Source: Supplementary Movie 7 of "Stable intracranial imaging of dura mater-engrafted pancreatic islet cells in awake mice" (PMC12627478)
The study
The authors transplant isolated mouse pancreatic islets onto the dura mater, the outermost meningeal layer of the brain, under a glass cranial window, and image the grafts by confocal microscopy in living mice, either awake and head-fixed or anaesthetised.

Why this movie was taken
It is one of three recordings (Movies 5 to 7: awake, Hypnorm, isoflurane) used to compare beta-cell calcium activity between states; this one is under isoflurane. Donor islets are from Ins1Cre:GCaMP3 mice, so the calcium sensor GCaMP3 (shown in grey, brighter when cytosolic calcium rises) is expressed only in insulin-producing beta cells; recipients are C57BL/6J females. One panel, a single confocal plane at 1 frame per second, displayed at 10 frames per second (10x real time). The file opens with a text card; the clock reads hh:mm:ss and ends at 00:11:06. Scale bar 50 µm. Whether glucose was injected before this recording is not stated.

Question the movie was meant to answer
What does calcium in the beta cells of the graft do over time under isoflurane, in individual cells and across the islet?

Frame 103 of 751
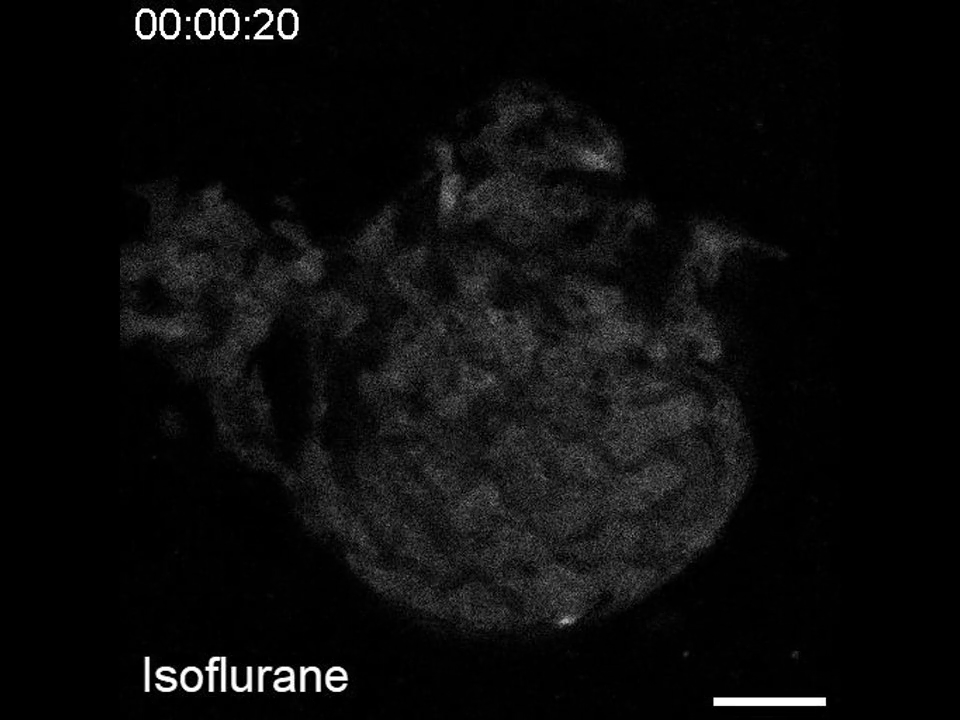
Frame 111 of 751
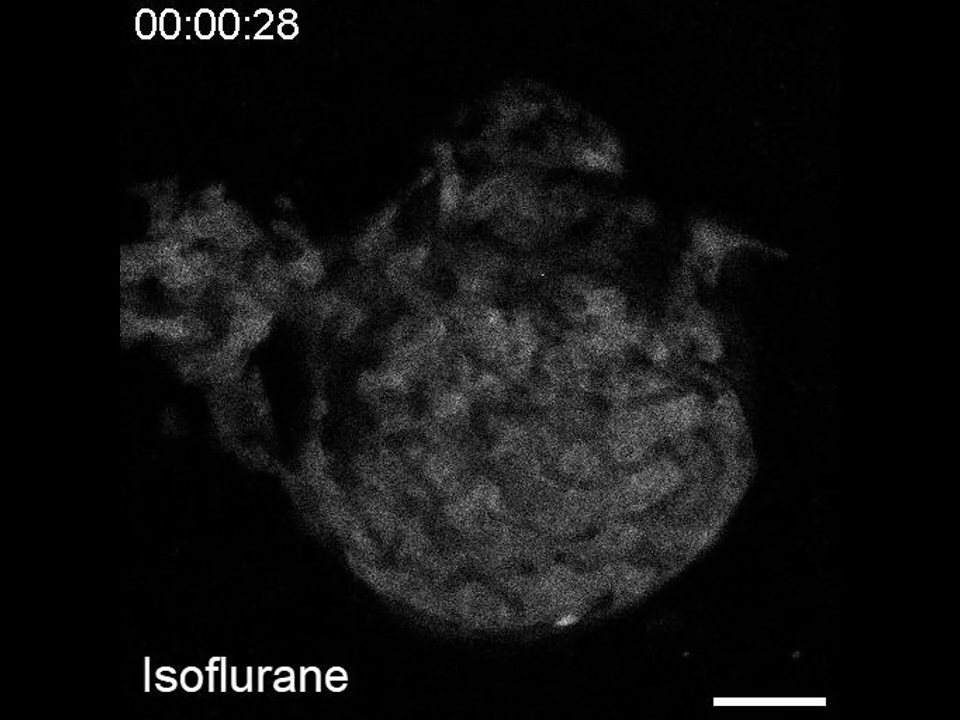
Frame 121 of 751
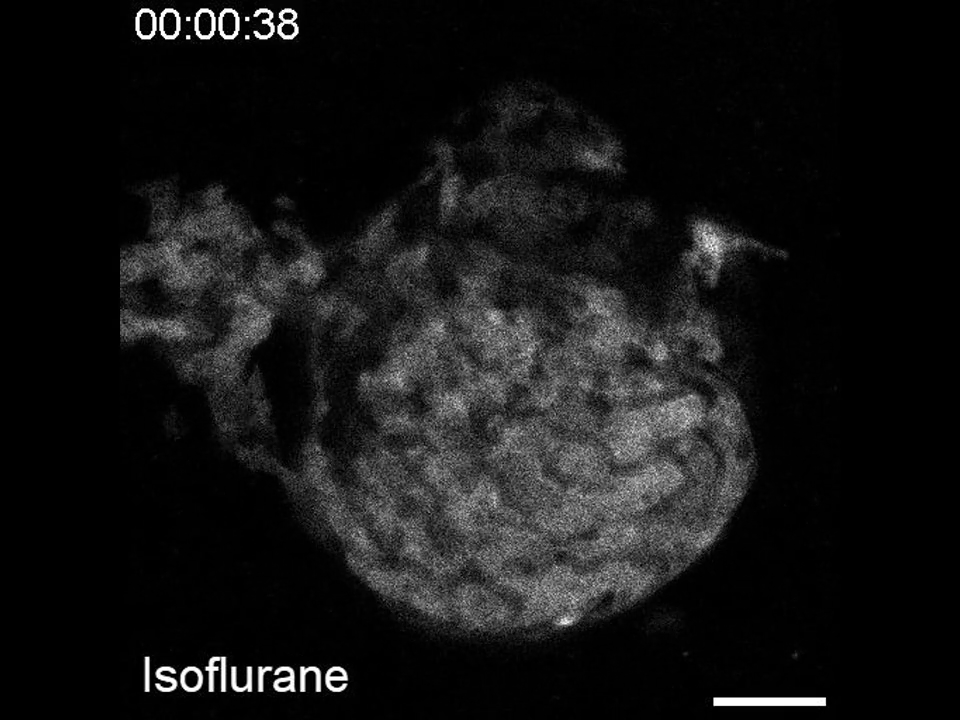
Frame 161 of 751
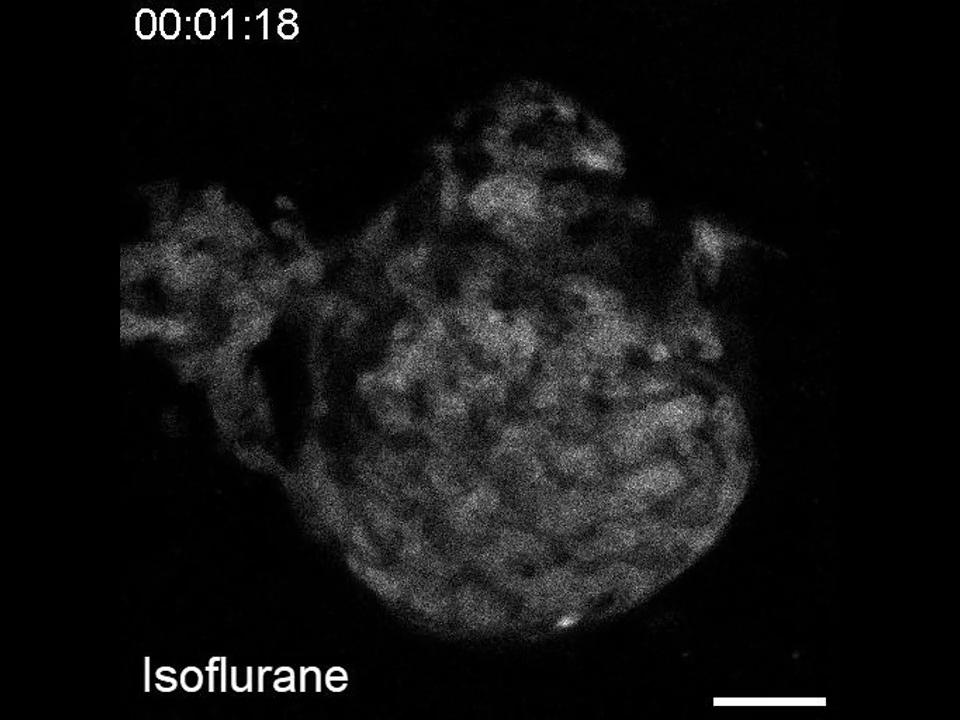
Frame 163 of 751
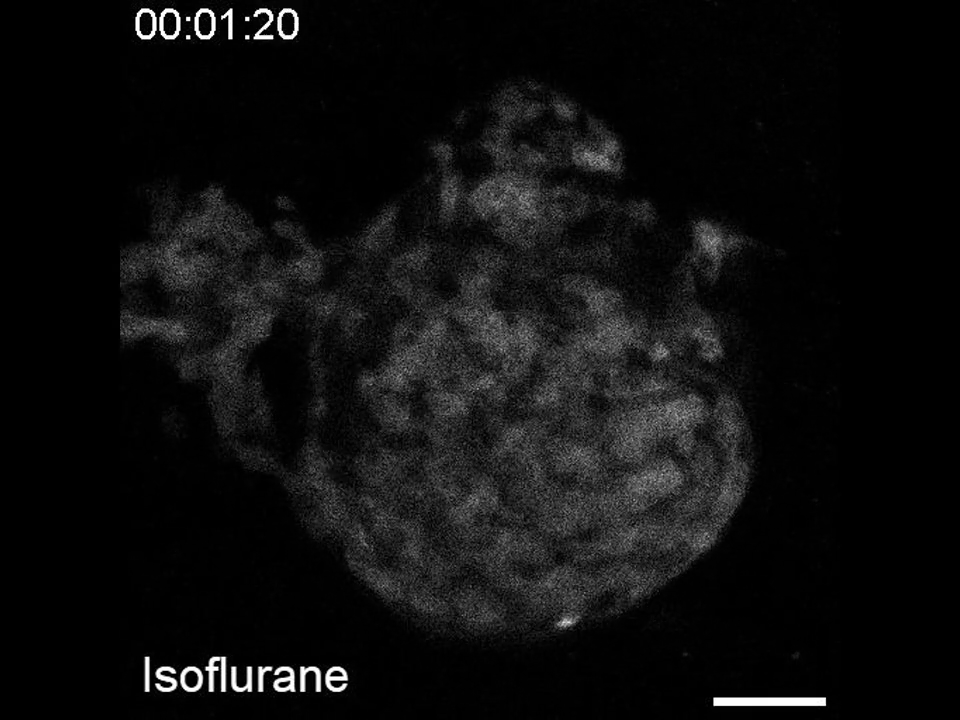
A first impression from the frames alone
Marginal cells may follow a pattern that repeats every three islet cycles, rather than firing at random or in every cycle. Seen (contact sheets plus notes): the spur responds strongly in cycles 1, 3, 4 and 6 and weakly in 2 and 5. The detached patch is on during the active phases of the same cycles (on from about 30, 298, 400 and 648 s) and off during the plateaus of 2 and 5. The single cell fires around cycles 2, 3, 5 and 6 and skips 1 and 4. The ring-like cell is raised in the silences after cycles 1 and 4. Cycles 1-3 and 4-6 thus look alike for the first three elements. Inference: weakly coupled oscillators with their own period can lock to a larger oscillator in ratios such as 2:3, which would produce this, and so would a slow shared input (glucose, blood flow, anaesthetic depth) modulating the margin. Against it: there are only two repeats, the pattern was found afterwards, two 4-of-6 patterns match by chance about 1 time in 15, the ring-like cell returns in cycle 6 with no counterpart in cycle 3, and the group below the upper lobe led in cycle 2 but not in 5.

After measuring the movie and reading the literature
Islet edge cells skip beats, without fixed pattern
Some small groups of insulin cells at the edge of a transplanted islet miss or precede the islet's calcium pulses, but the suggested pattern repeating every three pulses is not supported once all their bursts are counted.

The three-cycle rule is not supported, and the mechanism is untested: coupling, flow and glucose were not recorded, and my locking test cannot see a jittered 4:3 lock.

The beta cells of this graft pulse together about every two minutes, but some groups at the margin depart. The spur behaves as the first reader described: strong in four of six cycles, weak in 2 and 5 (56, 29, 100, 109, 29, 109 grey levels). The detached patch is off during plateaus 2 and 5 as stated, but it switches on eight times, and four of the eight bursts start in silences or at shut-off. Counting only active phases made it match the spur. The single cell's four episodes sit at very different phases although grouped by cycle number, and the ring-like cell has no repeat in cycle 3.

Tested directly, the three-cycle pairing ranks fifth of fifteen for the four elements together; for the patch alone it ranks first, but shuffling its own intervals gives p = 0.21. No exact test on six cycles can pass below 1 in 15, and a random four-of-six pattern repeats by thirds one time in five.

Movies 5 and 6 show the same graft. Awake, a patch at the corresponding place has intervals near 168 s against about 150 s, its lead shrinking from 86 to 34 s over four events. Under Hypnorm the upper lobe has five main onsets to the body's four. Against free running, the awake left lobe precedes the body by a steady 32-40 s, so it is coupled with a lead, and the faint Hypnorm patch follows the body (r = 0.85). In the hour-long awake Movie 9, one marginal cell fires 22 strong bursts in 30 islet cycles, with stretches like 101101101 that then break. An early lag-3 signal there did not survive re-segmentation. That is another view and state, so it tests the kind of behaviour, not this spur. In Movie 10 no region was shown to keep its own schedule.

The best reading, at about 65%, is a mixed margin: some groups driven with skipping (spur), some leading (left lobe), and one running past the islet (patch, one of four elements). Weak coupling is inferred. Simple-ratio locking and a shared slow input remain possible.

The paper reports correlation, period, amplitude and regionally uneven desynchronisation; I found no account of marginal timing or skipped cycles, and its awake and Hypnorm ROIs omit the left lobe and patch, though some out-of-phase Hypnorm cells are plotted. Regional independence in living islets is known, as is local activity in grafts. What remains is another example of a known kind.

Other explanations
1. True simple-ratio locking (first reader's idea), about 12%. FOR: the patch fires about four times per three cycles and its best pairing is lag 3 (1st of 15); four-event spacings are 3.02, 3.37, 3.21, 3.00 cycles; the Movie 9 cell shows 101101101 for a stretch. AGAINST: patch interval shuffle p = 0.21; combined pairing 5th of 15; Movie 9 sequence breaks. LIMIT: my index recovered a synthetic 3:2 lock (p < 0.001) but missed a synthetic 4:3 lock with 12 s jitter (m = 3: R = 0.11, p = 0.73).
2. Slow shared input (glucose, flow, anaesthetic depth) gating the margin, about 10%. FOR: spur and patch are both weak or off within cycles 2 and 5. AGAINST, weakly: the patch fires just after cycle 2 (216 s) and just before and after cycle 5 (495, 590 s), and single and ring cells follow other timings. Needs simultaneous flow or glucose; not recorded.
3. Chance firing of excitable cells without any rhythm of their own, about 8%. FOR: single, ring and spur have 3-4 events with irregular intervals. AGAINST: patch autocorrelation peaks near 95 s.
4. Artefact as main cause, about 5%. FOR: faint patch near codec floor; small spur rises in cycles 2 and 5 may be scattered body light. AGAINST: drift under 3 px, neighbours do not change together, events several times noise.

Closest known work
Nearest opened: PMC8289414, Robo-knockout islets in vivo with spatially distinct areas that oscillate with neighbours but not distant areas. Same: regional independence in a living islet. Differs: mutant islets in pancreas; no cycle-by-cycle ratios in the passages read.
PMC8397709 (opened): eye-engrafted Ins1Cre:GCaMP islets graded from local oscillations and partial waves to full waves. Same: local activity in grafts. Differs: 133 s recordings, too short for slow-cycle ratios.
PMC5743929 (opened): slices and models; small clusters active between glucose pulses. Differs: imposed glucose rhythm.
PMC3554663 (opened): slices; peripheral cells oscillate at low glucose (attributed to other cell types). Differs: here the sensor is beta-cell specific.
PMC9240067 (abstract only): alpha and beta cells phase-locked; different cell pair.
Left as new: an example in a normal-genotype dural graft, with slow-cycle skipping counted. Searches for n:m locking between beta-cell groups within an islet found nothing direct; ten searches are not exhaustive.

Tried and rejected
Movie 9 ROI at (631,249): lag-3 amplitude autocorrelation 0.44, p = 0.003, only low p among 8 units x 2 lags. Not upheld: with a tighter single-cell ROI and re-detected cycles lag 3 is 0.09, p = 0.23; binary sequence p = 0.29. The result depends on cycle segmentation.
Patch at m = 3, p = 0.031: not the harmonic expected for 3/4-cycle steps (m = 4, p = 0.51), one of 20 tests.
Whole-field amplitude autocorrelation in Movies 9 and 10: no positive lag 2 or 3.
Spur R = 0.93: p = 0.165 with n = 4.
'Left lobe runs on its own awake': withdrawn; the zero-lag r = -0.18 hides a near-constant 32-40 s lead.
'All four other movies repeat it': withdrawn for Movie 10.

